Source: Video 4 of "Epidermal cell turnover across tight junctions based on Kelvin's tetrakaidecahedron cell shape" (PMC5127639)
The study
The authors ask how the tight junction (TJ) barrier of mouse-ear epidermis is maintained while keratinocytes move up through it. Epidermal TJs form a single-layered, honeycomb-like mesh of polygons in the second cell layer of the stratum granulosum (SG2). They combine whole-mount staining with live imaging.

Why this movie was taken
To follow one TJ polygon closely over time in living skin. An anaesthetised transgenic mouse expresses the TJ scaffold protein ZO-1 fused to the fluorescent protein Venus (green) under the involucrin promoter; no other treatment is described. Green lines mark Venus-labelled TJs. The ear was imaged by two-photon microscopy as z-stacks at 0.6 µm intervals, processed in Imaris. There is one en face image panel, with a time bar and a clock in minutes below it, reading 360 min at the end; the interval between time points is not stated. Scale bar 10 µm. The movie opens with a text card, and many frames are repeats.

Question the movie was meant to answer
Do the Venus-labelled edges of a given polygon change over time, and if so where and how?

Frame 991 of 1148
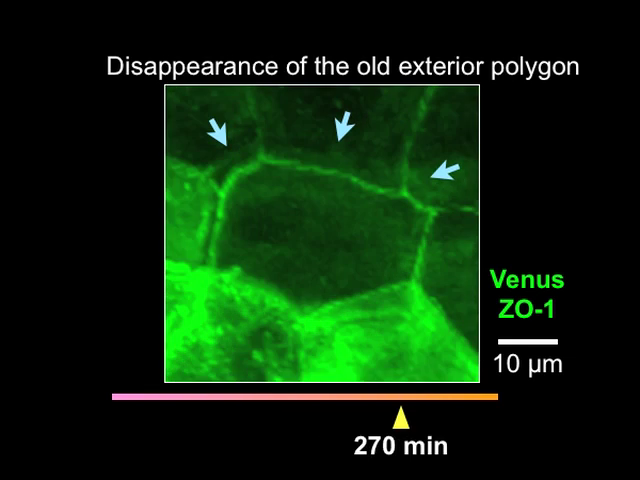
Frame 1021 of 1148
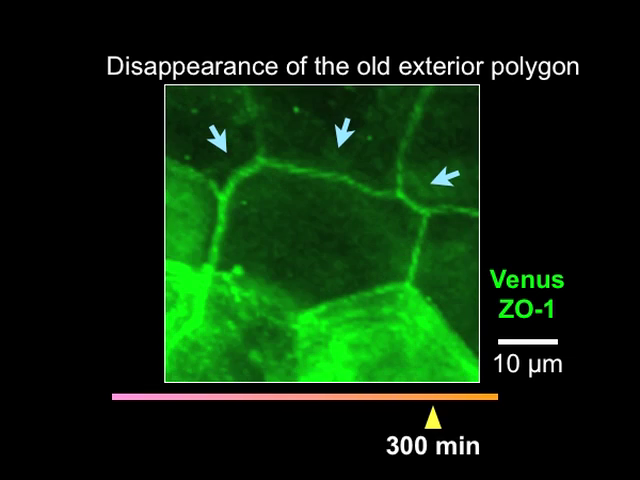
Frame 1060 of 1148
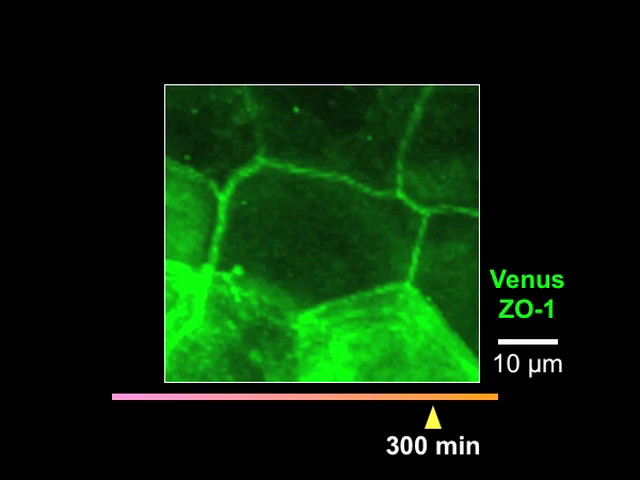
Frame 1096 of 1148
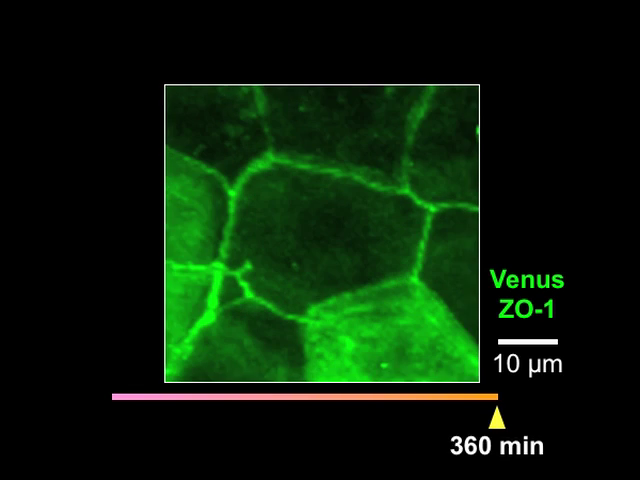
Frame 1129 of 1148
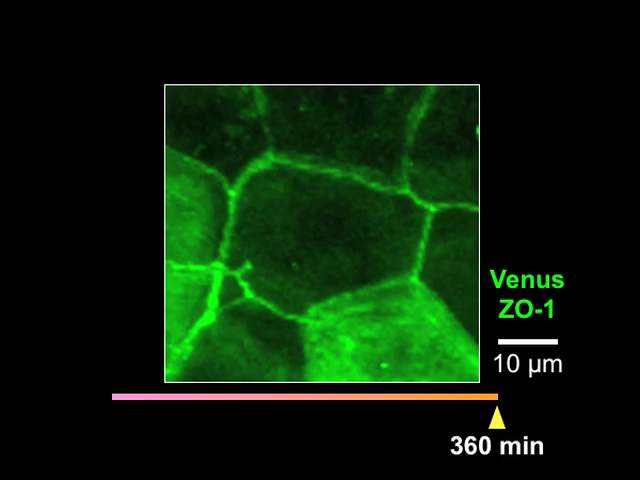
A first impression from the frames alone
The lower left neighbour loses most of its diffuse Venus within one 30 min step, as its shared edge is exchanged. Frames show: the neighbour is hazy and granular at 300 min and mostly dark at 330 min, while the lower right neighbour stays bright, so a global brightness change does not explain it. Established knowledge: granular keratinocytes acidify their cytoplasm as they die to form corneocytes, and yellow fluorescent proteins dim at low pH. Inference: the step could be the terminal death of the outgoing cell above, with quenching or loss of Venus, so that edge exchange and cell death are closely timed. Alternatives are loss of material above the cell, a focus change, or proteolysis of the reporter.

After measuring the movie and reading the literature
Haze over a neighbouring skin cell drops abruptly
In one skin cell of four examined, the grainy glow of a labelled seal protein dropped by about a quarter (about half above background) in a single half-hour step after its old seal had broken up, probably because an older cell lying above lost its signal; whether that cell was dying or turning acid is untested.

The tests needed to name a cause could not be run: these are projected, one-colour movies without depth, pH or calcium. What can be judged is the dimming itself, its shape and its order.

In Video 4, as one tight-junction polygon is replaced, the cell at its lower left darkens between 300 and 330 min. The step lies between two real time points. After registration it is -27%, against -2 to -15% in seven other regions, so some shared dimming is possible but the cell stands out. Above the centre-cell background the loss is about half. Fine texture also halves, unlike the lower-right cell. 'Loses most' is too strong: the cell had brightened for hours, was already declining from 240 min, and ends brighter than at 30 min.

The lost signal follows cell outlines and includes a crescent beyond the newly visible line. The likeliest reading is an older, wider cell above, as the paper's exterior polygons would predict. The crescent is weaker proof than it looks, because the old edge was dissolving there.

The old edge is saturated to 180 min, weaker from 210 and a diffuse band by 300, before haze and granules go and a thin line is distinct at 330. How general is this? Of four dimming cells, one shows a sharp step. One Video 2 cell loses edge, then becomes granular and dims over 60-90 min. The second Video 2 cell dims weakly without an edge-first order, and the centre polygon of Video 4 fades gradually along with its edge. So edge-first order holds in two of four, and the sharp step in one of four. No claim beyond these cells is made.

Acid death is untested. SG1 cells are known to undergo about an hour of high calcium and then acidify and lose granules, and in living mouse skin granules vanish within about 10 min of the calcium fall. That fits the look of the event. Against a single quench, edge loss precedes haze loss here, and the paper's model inserts an SG1 stage before cornification. Breakdown or dispersal of ZO-1 after junction loss is at least as plausible, and a projection change is not excluded.

The paper reports the edge exchange; in the passages and figures opened it does not report the haze, and Fig 1F stops one step early. The nearest paper opened is PMC5919969. What remains new is small: the delay between junction loss and haze loss in one cell, partly supported by a second.

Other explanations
1. Acid quenching in a dying cell (about 20%). For: SG1 cells acidify rapidly after about 60 min of high calcium; YFP-type dimming at low pH is established knowledge. Against: in LL the old edge dims from 210 min, before the haze, so one quench does not explain both; the paper's model places cornification after an SG1 stage. Neither point excludes a quench of the haze alone. Untested.
2. Focus, z-crop or projection change (about 25%). For: projected stacks, frame drift, control regions fall by 2-15%. Against: LL falls -27%, with cell borders and texture loss, and stays low at 360. Needs z data; untested.
3. Surface debris over the cell (under 10%). For: bright blobs come and go (60 min in this movie; Video 3). Against: cell-shaped and builds over hours.
4. Loss of Venus in the surviving lower cell (about 15%). For: the crescent may be edge remnants. Against: crescent and haze fall together.
5. Bleaching or global scaling (under 3% as the sole cause). Against: LL exceeds all seven control regions.
Probabilities for location (lower cell, debris) and mechanism overlap and do not sum to one.

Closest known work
Nearest: PMC5919969 (opened in passages, 2018). Intravital mouse skin: SG1 calcium rise of about 40 min, then within 10 min nuclear change, loss of granules and a cell indistinguishable from cornified neighbours; calcium-high cells lie above ZO-1-EGFP junctions. Same: abrupt granular-to-homogeneous change in a superficial granular cell. Differs: calcium and tdTomato read-outs; tdTomato rises; I did not see junction loss timed in passages read.
PMC5127639 (opened): same movie, edge replacement only.
PMC10744242 (opened, review): calcium, then acidification and granule loss in SG1. The PNAS 2021 primary paper was not opened.
PMC7099034 (opened): cornification in a human model, no live junction label found.
PMC3273471 (opened): ZO-1/occludin networks span SG1 and SG2 in fixed skin.
Left as new: only the relative timing of old-edge loss and haze loss in one cell, with partial support in a second.

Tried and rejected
- Splice or fade: rejected.
- Global dimming as sole cause: rejected, but after registration seven controls dim 2-15%, more than first measured.
- Saturation: 0% in LL at 300 and 330.
- Crescent as proof of an overlying cell: weakened, since the dissolving old edge occupied the same band.
- Template match of the Video 4 polygon in Videos 2 and 3: no convincing match (best about 0.5); no positive control, so it does not count as a negative.
- Automatic scan for sudden losses: recovers the annotated upper cell of Video 2 at 210-240 min, but most hits are drift, blobs or borders, so it gives no reliable count.
- Depth plot, pH, calcium: cannot be done on these projected one-colour movies.

